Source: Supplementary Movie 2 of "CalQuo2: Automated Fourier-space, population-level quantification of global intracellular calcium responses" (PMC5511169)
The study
The authors wrote software that segments many cells at once and classifies each cell's whole-cell calcium signal over time. They test it on Jurkat T cells dropped onto glass coverslips carrying different ligands for the T-cell receptor complex, or no ligand.

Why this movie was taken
It is one of five such recordings, one per surface. Here the glass carries 9V:MHC, a variant NY-ESO-1 peptide on MHC class I. The Jurkat cells express the matching 1G4 T-cell receptor and CD8, and are loaded with Fluo-4 AM (greyscale, brighter when intracellular calcium rises). Single panel, spinning-disk confocal, 10x objective, 37 °C. Cells are pipetted onto the coverslip during the recording. Ionomycin is added for the final 100 of 1000 original frames (from about 738 s) to check that each cell can release calcium. Original frame time 0.82 s; this file has fewer frames, so follow the printed clock (0 to 811.80 s). Scale bar 100 µm.

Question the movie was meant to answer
Does calcium change in individual T cells after they land on this surface, when, and with what pattern over time?

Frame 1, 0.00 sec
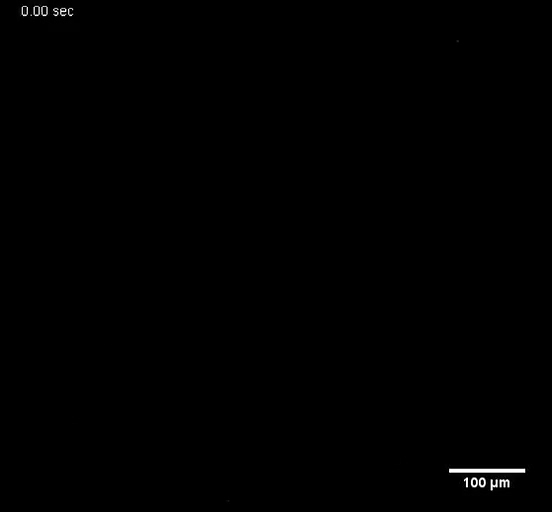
The system is a T cell meeting its antigen, reduced to one cell type and one ligand-coated surface. Each Jurkat cell carries the 1G4 receptor, which recognises the 9V peptide held in MHC class I on the glass, while CD8 binds the MHC itself and helps bring the kinase Lck to the receptor. From other work, receptor engagement leads Lck and ZAP-70 to phosphorylate LAT, which recruits PLCγ1. The IP3 this enzyme makes opens calcium channels in the endoplasmic reticulum, and STIM1 senses the emptying store and opens Orai1 channels in the plasma membrane, so entry from outside can sustain the signal. Calcium then activates calcineurin and NFAT, and its timing, whether one spike, a plateau or oscillations, shapes the response. Fluo-4 reports that timing cell by cell as cells land.

At present the surface has ligand but no recognisable T cells, so no receptor is yet being engaged in view. Even strongly brightened, the field holds only two specks a couple of µm across, far smaller than a roughly 10 µm Jurkat cell. Both sit at the same camera position in the no-ligand recording, so they are most likely camera defects rather than material on the glass. Resting cells load Fluo-4 dimly, but the empty field fits a recording begun before cells settled, giving a baseline in which each landing can be timed.

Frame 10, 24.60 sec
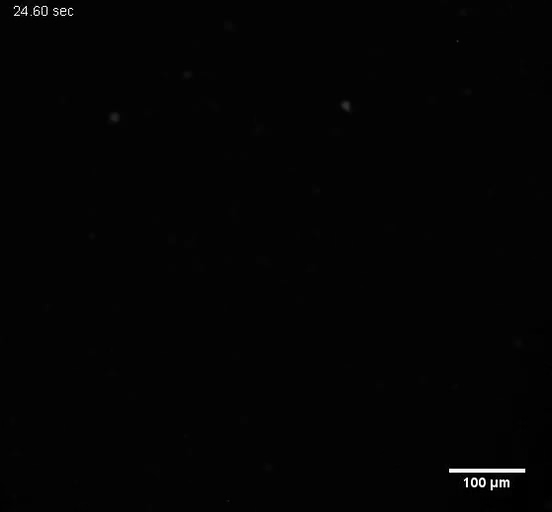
The first T cells have now reached the imaged layer, so contact with 9V:MHC can begin. At 21.32 s the field still holds no recognisable cells. By 24.60 s it holds two bodies of Jurkat size, a smaller one and a scatter of much fainter patches, so cells arrive within about 3 s. That is too sudden for cells settling gradually under gravity and fits a pipetted suspension being swept in. The faintest patches are probably cells above focus or resting cells with little Fluo-4 signal, though compression makes them hard to count.

The brighter cells need not be signalling yet. In other T-cell work, calcium usually rises several seconds or more after receptor engagement, while Lck, ZAP-70, LAT and PLCγ1 act in turn. Uneven dye loading, handling stress or better focus could explain their lead, and each cell needs a time course to decide.

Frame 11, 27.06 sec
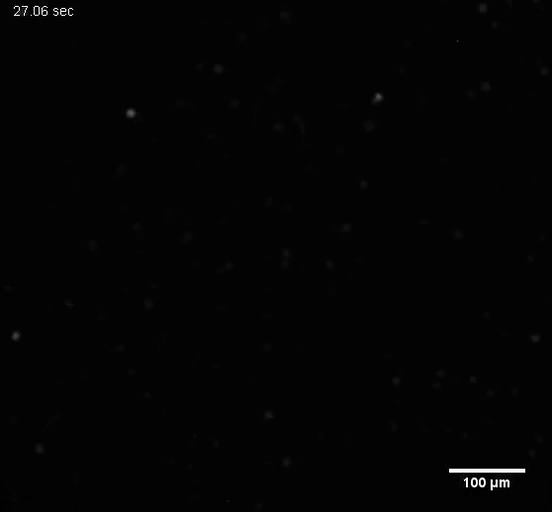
The T cells are still being carried over the ligand rather than settled on it, so few can yet have made lasting contact with 9V:MHC. In 2.46 s the best-matched cells all shift the same way, two by a little over 40 µm and two, including one of the brightest, by about 23 µm. The unequal distances rule out a simple jump of the whole image. Speeds of roughly 9 to 18 µm/s are some hundred times faster than T cells typically crawl, so residual flow from pipetting must be moving them. The slower cells are probably nearer the glass, where flow is weaker, or have begun to catch on it.

Dozens of faint round cells now show, and some look brighter, including one of the slow ones. Sinking into focus could explain this as well as rising calcium could. Most cells remain dim, as expected of resting cells or cells still out of focus, with no sign yet of a shared calcium response. Clear landing times will come only once cells stop moving.

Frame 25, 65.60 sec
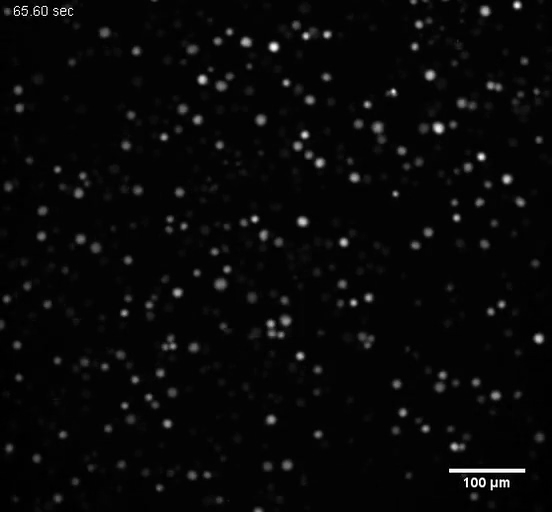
The T cells have settled on the ligand, and many now raise their cytosolic calcium, the first population-level response. By about 47 s a dense layer of dim cells holds nearly still, so the flow has died down. A few cells are bright by 51.66 s, dozens by 59.86 s and more by 65.60 s. Many brighten in place within roughly 8 s, too abruptly and too strongly to be arrival alone. Final sinking into focus may add a little.

The rise probably reflects 1G4 engagement of 9V:MHC, with IP3-driven store release followed by Orai1 entry, though Fluo-4 cannot separate these sources and the no-ligand surface is the needed control. Onset is staggered and many cells stay dim, probably because contact time and signalling delay vary. What looks like one of the brightest early arrivals did not climb with the rest, so its lead was not an early sustained response. Most responders are still bright at 65.60 s, too soon to tell spike from plateau.

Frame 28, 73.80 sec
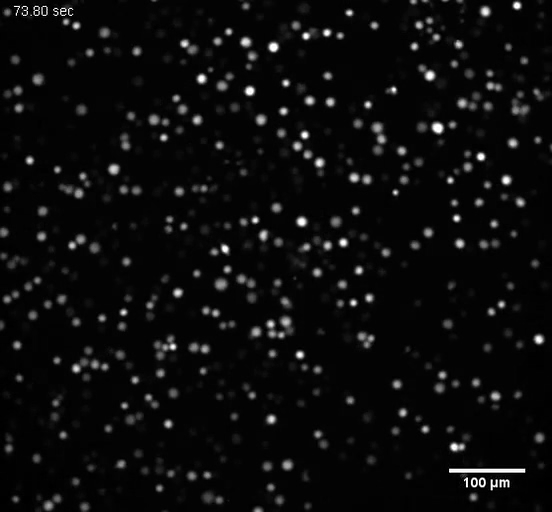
The calcium response is spreading through the population by recruitment, as cell after cell crosses its own threshold while earlier responders stay on. Roughly ninety cells go from dim to bright in the 8 s to 73.80 s, most at places where only a dim cell or nothing clear was visible before. One climbs progressively over about 5 s, whereas another goes from barely visible to among the brightest within 3.3 s. Such steep, switch-like rises fit IP3-driven store release, which amplifies itself because calcium further opens IP3 receptors, though Fluo-4 cannot show the source.

Neighbours switch on independently, with no advancing wave, which points to each cell's own contact with 9V:MHC rather than a signal passed between cells. Nearly all cells bright at 65.60 s remain so, ruling out spikes of only a few seconds; probably Orai1 entry is beginning to sustain them. Almost all cells dim together by about a tenth near 68 s, then brighten together by about a fifth at 71 s and again more slightly by 73.80 s. Cells already bright all change by nearly the same factor, so this is probably a focus or illumination change, and it accounts for much of the earlier responders' apparent gain. Some cells remain dim, so recruitment may continue.

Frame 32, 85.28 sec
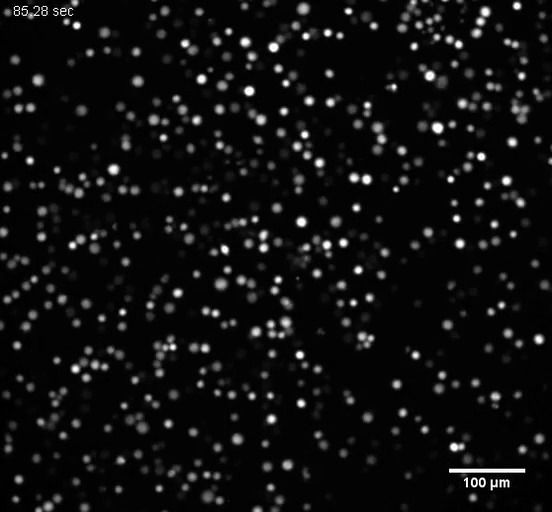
The population is still being recruited while its earlier responders hold raised calcium, so the overall response grows mainly because more cells join it. Well over a hundred cells brighten visibly by 85.28 s, scattered among steady neighbours. Several occupy the positions of dim cells already visible at 73.80 s, which favours a calcium rise over fresh arrival, though some others could still be sinking into focus. Speeds differ: some cells go from barely visible to bright within about 3 s, whereas others climb over 6 s or more.

Nearly all earlier responders remain bright, and those on since 65.60 s have now lasted about 20 s without obvious oscillation. That is longer than a brief store-release spike and strengthens the case for Orai1 entry, although saturation could hide small dips in the brightest cells. The late joiners probably made firm contact later or needed longer to gather enough 1G4–9V:MHC signalling to trigger release. Their plateau heights differ, partly through dye loading and focus, so onset time is the safer comparison.

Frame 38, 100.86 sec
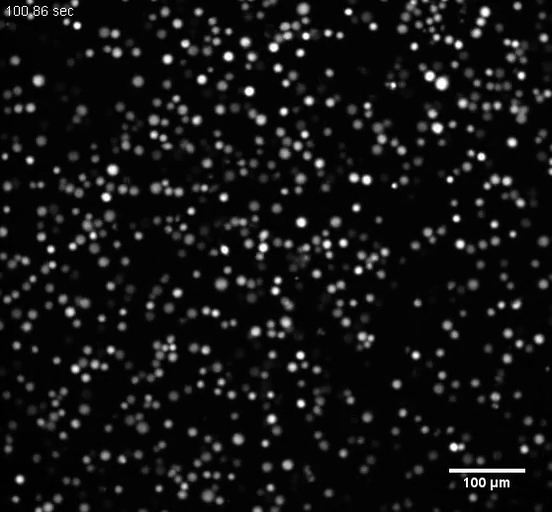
The T cells keep committing to the calcium response one at a time, and almost none visibly leave it, so activity accumulates across the population. Many dozens more brighten by 100.86 s. Two neighbours show how abrupt and staggered the switch is: one jumps from dim to near its final brightness between 85.28 and 87.74 s, then holds for about 13 s, while another rises mainly between 95 and 98 s. Others nearby climb gradually.

Onsets now span about 50 s. That is probably more than the signalling delay alone would produce, so differences in when cells make firm contact likely contribute. Some appear where no cell was clear before and may have sedimented from higher in the drop.

Most responders from 65.60 s have stayed high for about 35 s, though a few look slightly dimmer. At this level, calcium entry, probably through Orai1, must roughly balance removal by plasma-membrane and ER pumps. No clear oscillation or return to baseline is visible yet.

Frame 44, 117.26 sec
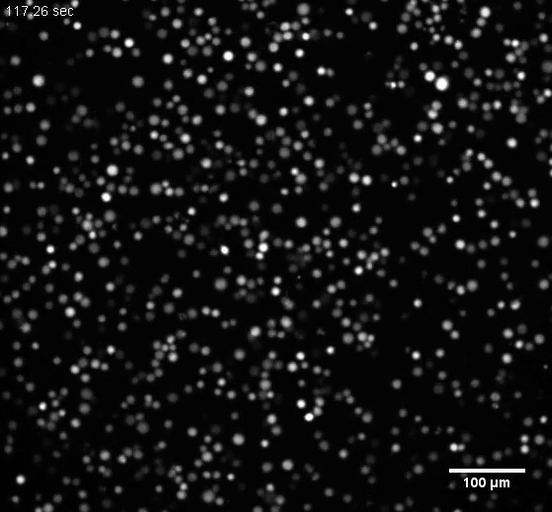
The population is now in two phases at once: late cells are still switching on, while some earlier responders ease from their initial peak toward a lower but still raised calcium level. One cell, dim at 109.06 s, becomes among the brightest in the field between 111.52 and 114.80 s, while the bright cell beside it hardly changes. Another climbs over about 5 s from 106.60 s and then holds. Onsets therefore span over 60 s, again without a spreading wave.

Several of the brightest cells at 100.86 s are noticeably dimmer by 117.26 s, yet others keep their brightness. That unevenness argues against bleaching or flicker alone, though small focus changes could contribute. The decline probably reflects fading store release, with pumps clearing calcium and calcium partly inhibiting its own entry, until Orai1 influx balances removal at a lower plateau. Most responders stay well above the dim cells, and no clear repeated spiking is visible.

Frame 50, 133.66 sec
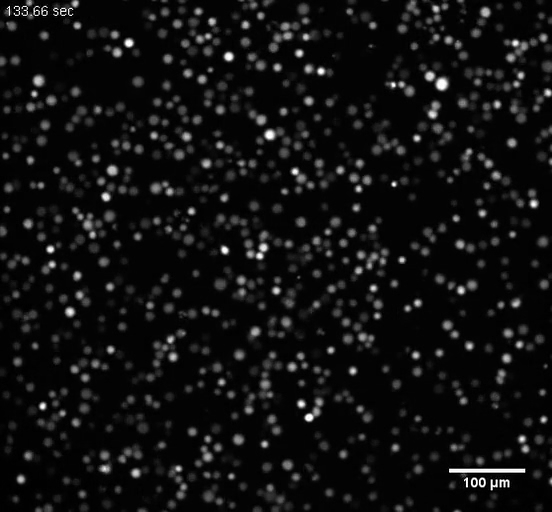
The population has passed from mainly recruiting responders to mainly relaxing, because more cells are now losing calcium signal than gaining it. Many cells that were bright at 117.26 s are clearly dimmer by 133.66 s. One of an adjacent bright pair fades smoothly over about 10 s, more slowly than typical onsets, as expected if pumps gradually clear calcium once store release weakens. Most remain visible at a lower level, probably sustained by reduced Orai1 entry. Several of the brightest cells hardly change, which argues against uniform bleaching, although saturation could mask some loss.

Recruitment continues but is sparser. One cell, present but dim from at least 111 s, begins to brighten at about 120 s, is among the brightest by 123.82 s and holds for 10 s, so it was triggered in place some time after arriving. Others turn on as late as 131–134 s. Onsets thus span about 80 s. These latecomers probably made contact late or needed longer to trigger, and the earlier responders' decline beside them suggests that each cell keeps time from its own onset. No repeated spiking is evident.

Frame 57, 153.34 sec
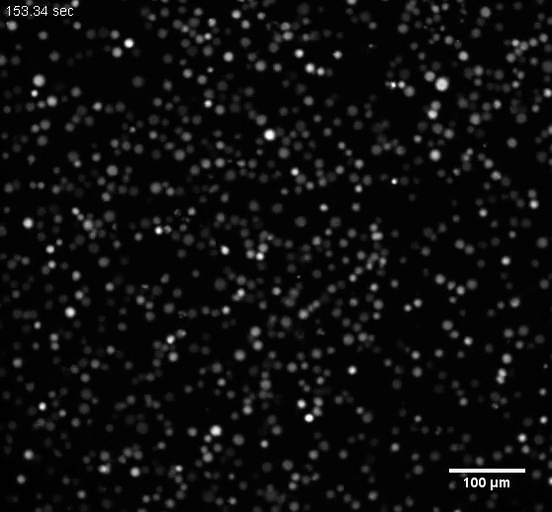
The population is now mostly in the relaxing phase of its response, with calcium still falling in earlier responders. Many cells fade further by 153.34 s. One of a close bright pair declines gradually while its partner stays brighter, so the decay follows each cell's own calcium balance. In other Jurkat work, rising calcium activates the plasma-membrane pump PMCA with a delay, so clearance catches up with entry and produces a peak followed by a lower level. That probably contributes here. The level reached is uncertain, because the dimmest faders now resemble resting cells and need not have sustained Orai1 entry.

Recruitment has become sparse but stays abrupt. One dim cell turns bright between 139.40 and 141.86 s and holds for over 11 s. Another, with no clear cell there at 147.60 s, appears by 150.06 s and brightens further, probably a late lander. Onsets thus span about 100 s. A minority of early bright cells hardly decline, and no repeated spiking is evident.

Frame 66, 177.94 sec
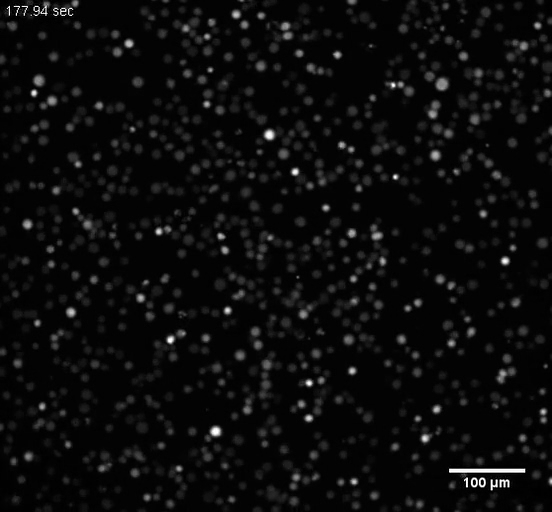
The population keeps relaxing while a trickle of cells still switches on, so the response is now a fading first wave with individual late starts. Most earlier responders dim further by 177.94 s. One of the brightest holds until about 170 s, then fades over the next 8 s, again suggesting a decline timed from each cell's own onset. A few stay strongly bright, probably where Orai1 entry still matches pump clearance.

Late onsets take different routes. One cell, barely visible at 153.34 s, is bright by about 162–165 s and still bright at 177.94 s. Another climbs over roughly 10 s from about 165 s. A third appears by 164.82 s where none was clear before, probably a late lander. Around 176–178 s, one cell brightens within 2.5 s after lying dim for over 10 s. It had already been moderately bright at about 120–150 s, so this is a second rise in a relaxed cell and not slow first triggering. First onsets now span about 125 s. Renewed rises are still few against the hundreds of cells with a single response.

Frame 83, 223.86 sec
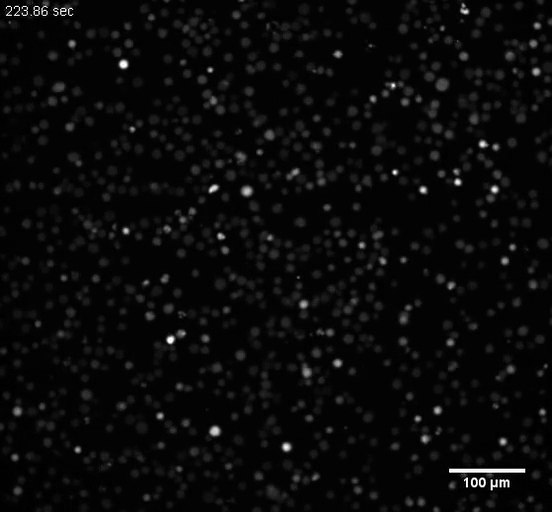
The population has moved deeper into relaxation, with only scattered late cells switching on, and one latecomer completes most of a rise and fall within this interval. It is not evident at 185.32 s, is among the brightest cells by 194.34 s and stays so through 208.28 s, then is clearly dimmer by 216.48 s and fades further. While it fades, neighbours with different onsets stay bright, which strengthens the idea that each cell's decline is timed from its own start. Store release probably wanes while pump clearance overtakes Orai1 entry.

Other onsets vary. One cell strengthens gradually from 185 to about 202 s and then holds, whereas another is bright by 208.28 s where none was clear at 202.54 s, probably a late lander. First onsets now span about 170 s. About a dozen cells rise again after an earlier peak. One long-lasting responder that had fallen to a dim level by about 190 s is bright again at 202 s, and another, dim at 177 s, is up at 194–205 s and again, more weakly, near 218 s. These cells probably refill their stores enough to release again. The brightest cell at 177.94 s fades to a modest level, while a few remain strong, arguing against simple bleaching. Dim responders cannot yet be told from non-responders.

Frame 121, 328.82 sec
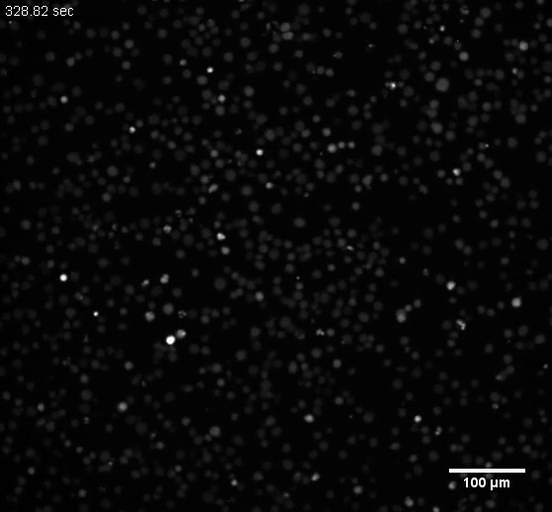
The population has largely come down from its first calcium wave, leaving a quiet layer with only isolated active cells. Most of the brightest cells at 223.86 s weaken together with their dimmer neighbours' signal; one stays high at 241 s, drops by 259 s and is barely distinct by 275 s. Pumps now probably outpace Orai1 entry in most cells. The cells remain in place, so leaving the surface does not explain the general loss.

Behaviour still differs between cells. One late starter, bright by 259 s, holds for 70 s, whereas another brightens from an already visible dim state by 259 s and then declines. A third is dim at 292.74 s, bright at 311.60 s and dim again by 328.82 s; it is the cell that rose near 177 s, so this is renewed release. Two touching cells near the upper edge, quiet since about 220 s, both jump at 281–284 s and decline over the next tens of seconds. Their near-simultaneous start contrasts with the rest of the layer and could reflect coupling or a shared history, such as recent division. About thirty cells in all rise again after an earlier peak. Another dim cell switches on after 311.60 s, extending first onsets to roughly 270 s. A lumpy, fragmented body seen from about 259–275 s may be a damaged cell or debris, not a responder.

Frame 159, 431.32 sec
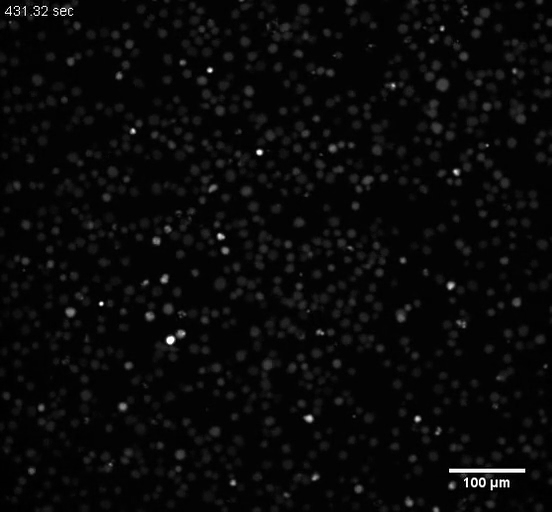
The T-cell layer is now mostly at low calcium, and its remaining activity comes from scattered transients, several of them repeats. The touching pair near the upper edge rises together again, peaking at about 337–341 s, and is weaker by 364.08 s and no longer distinct by 380.48 s. Another cell gives its first clear rise at about 333 s, dips, and peaks again at about 353 s. A further cell, already faintly visible, brightens by 380.48 s, stays up at 396.06 s and is dim by 414.92 s. These rises last only tens of seconds, unlike the earlier prolonged responses. They probably reflect brief IP3-driven release from partly refilled stores, cleared by pumps before Orai1 entry can sustain them. Apart from the pair, the active cells keep no common timing.

One strongly bright cell from 328.82 s declines steadily from about 335 s and is quiet by about 400 s. Two cells switch on after 414.92 s. One had given a long response that ended near 220 s, so it is renewing its signal; the other, visible but dim, rises clearly for the first time, so first onsets span roughly 370 s.

A few compact cells hardly change throughout. They may sustain Orai1 entry, but damage or heavy dye loading would look similar; ionomycin may help separate these.

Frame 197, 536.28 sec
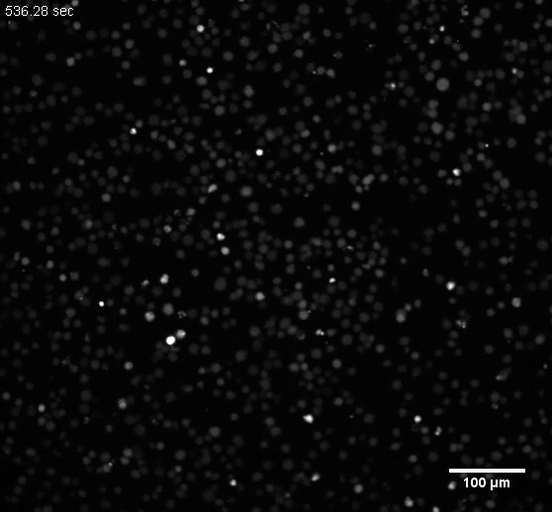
Against a mostly low-calcium layer, a few cells now release calcium repeatedly, at intervals of tens of seconds. One cell, inconspicuous at 431.32 s, is raised at 448.54 s, indistinct at 467.40 s, bright at 483.80 s, fading at 501.02 s, indistinct at 519.06 s and bright again at 536.28 s. Another is bright at 431.32 s, dim from 448.54 s, bright at about 510–519 s and dim by 536.28 s. Both stay in place, so movement does not explain it. In other Jurkat work, such oscillations combine IP3-receptor release with pulsing store-operated entry, the entry being the larger contributor, while SERCA refills the store (PMC10641176). That probably operates here. What drives it is open: continuing 1G4 contact with 9V:MHC could, but human T cells also show spontaneous calcium episodes without antigen (PMC5747518).

Another cell rises near 462 s, dips and peaks again near 484 s, and is dim by 501 s, while one inconspicuous at 517 s is bright by about 527 s and weaker at 536.28 s. Most active neighbours remain unsynchronised. The touching pair near the upper edge is the exception, rising together again at 437–440 s and fading by about 480 s. The compact, constantly bright cells still do not change, which leans towards damage or heavy dye loading.

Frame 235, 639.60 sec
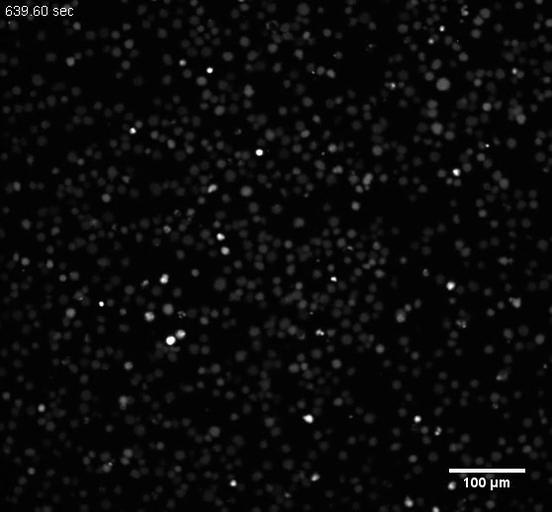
The T-cell layer stays mostly at low calcium, with a few cells still firing brief transients. One cell bright at 536.28 s has fallen by 551.86 s, while another dips near 542 s, rebounds by 551.86 s and is dim by 571.54 s. The touching pair near the upper edge rises together once more, is raised at 571.54 s, remains so through about 604 s, then fades by 639.60 s. It has fired together several times since about 280 s, with weaker peaks this time and the longest pause yet. A third cell is bright only at about 624 s, having fired near 522 s too, and another is rising at 639.60 s.

Some ten minutes after landing, the same few cells thus supply much of the activity, probably through occasional IP3-driven release from refilled stores, with pumps then restoring low calcium. This need not mean that 1G4 is still engaged, because T cells can show calcium episodes without antigen (PMC5747518), and the no-ligand surface tests how common that is.

The quiet cells themselves brighten slightly, by under a tenth over this interval. Slow calcium leak could do this, but so could dye or focus changes. The compact, constantly bright cells hold steady. One formerly rounded bright cell now looks dimmer and lumpy, possibly from damage. Ionomycin has yet to show which quiet cells can respond.

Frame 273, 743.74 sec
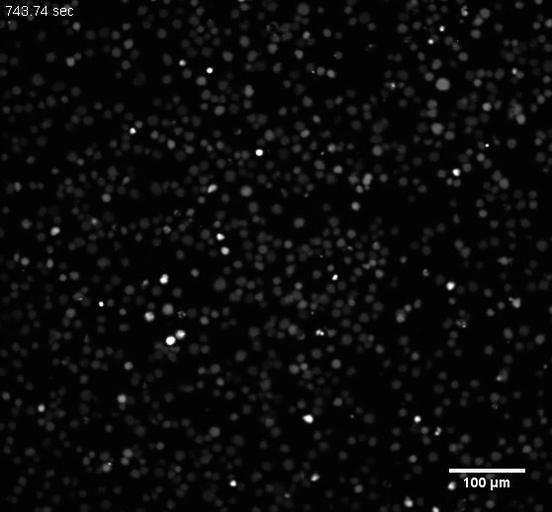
The T-cell layer remains mostly at low calcium, with only sparse transients and no population-wide ionomycin response yet. One cell, still modest at 639.60 s, is bright at 656.82 s, already weaker at 674.86 s and dim by about 694 s. A cell near the left edge peaks around 686–691 s, is weaker at 708.48 s and has faded by 727 s. The touching pair rises together again at about 689 s, now to only about half its earlier height. Another repeatedly active cell is raised from about 657 to 716 s, so both amplitude and duration vary, probably because each cell releases different amounts of stored calcium and clears it at its own pace.

The quiet cells again brighten by about a tenth over this interval, a slow shared creep that could be calcium leak or a dye or focus change.

One cell on the left brightens between 727.34 and 743.74 s while its neighbours stay dim, so it is more likely another independent event than the start of the ionomycin response, though an early responder is possible. Ionomycin carries calcium across membranes without needing 1G4 signalling, so it should act on most cells. Six seconds after its nominal addition, it has probably not yet reached or affected this layer. The compact, bright cells still hold steady.

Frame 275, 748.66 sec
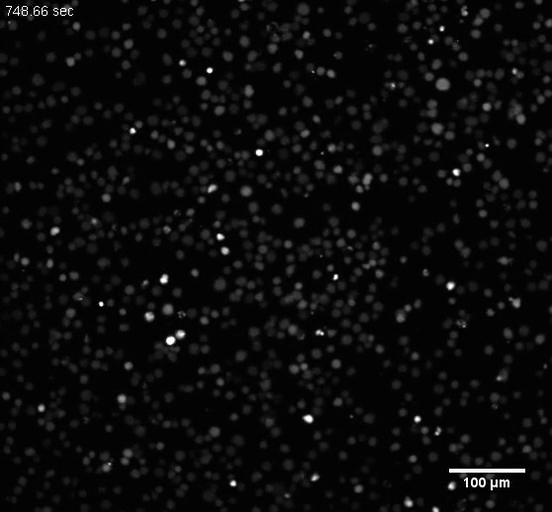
The T-cell layer does not visibly change in these 5 s: the many quiet cells stay at low calcium, the bright ones hold their level, and no cell clearly switches on or off. The cell on the left that had risen by 743.74 s stays bright while its neighbours remain dim, which favours an independent event over an early ionomycin response.

About 11 s after the nominal addition, the ionophore has therefore probably not reached the cells at an effective dose. In other work, ionomycin raises cytosolic calcium within seconds to tens of seconds of reaching a cell, by releasing stores and promoting entry from outside. Its arrival here depends on mixing through the drop, since diffusion over millimetres would take many minutes. The actual addition may also have come later than the frame count implies. The steady layer gives a stable baseline for judging each cell's coming response.

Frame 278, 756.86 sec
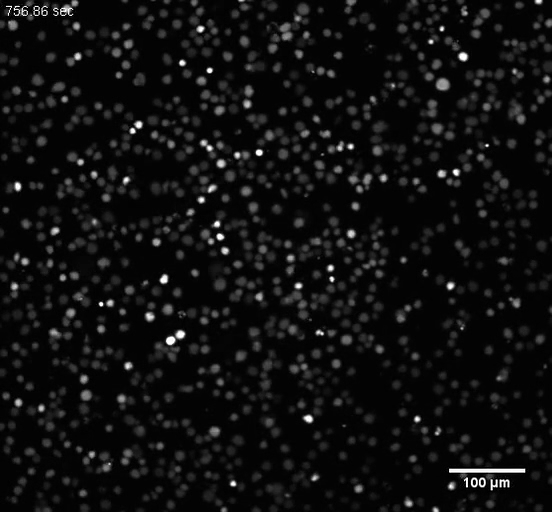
The T-cell layer is now starting its shared calcium rise, most likely because ionomycin has reached the cells. At 751.12 s nearly every cell across the field brightens at once by about a fifth. Compact bright cells below saturation share this step and barely change afterwards, so it is probably an optical or focus change caused by the addition and not calcium. The calcium rise itself begins by 754.40 s, far more synchronously than the staggered receptor response. Many responders occupy the positions of dim cells visible at 748.66 s and stay in place, so they are not new arrivals. From other work, ionomycin releases stored calcium and promotes entry from outside without needing 1G4 signalling. Mechanical stimulation by the added liquid could contribute.

The response crosses the field. Measured from 751.12 s, the typical cell on the left gains about 17% by 754.40 s while central and right-hand cells have not yet moved. By 756.86 s the gains are about 31% on the left, 18% in the centre and only 3% on the right. The drug probably arrives from the left as it mixes through the drop. The responders show that quiet cells could still raise calcium and report it, whereas the compact, constantly bright cells barely do.

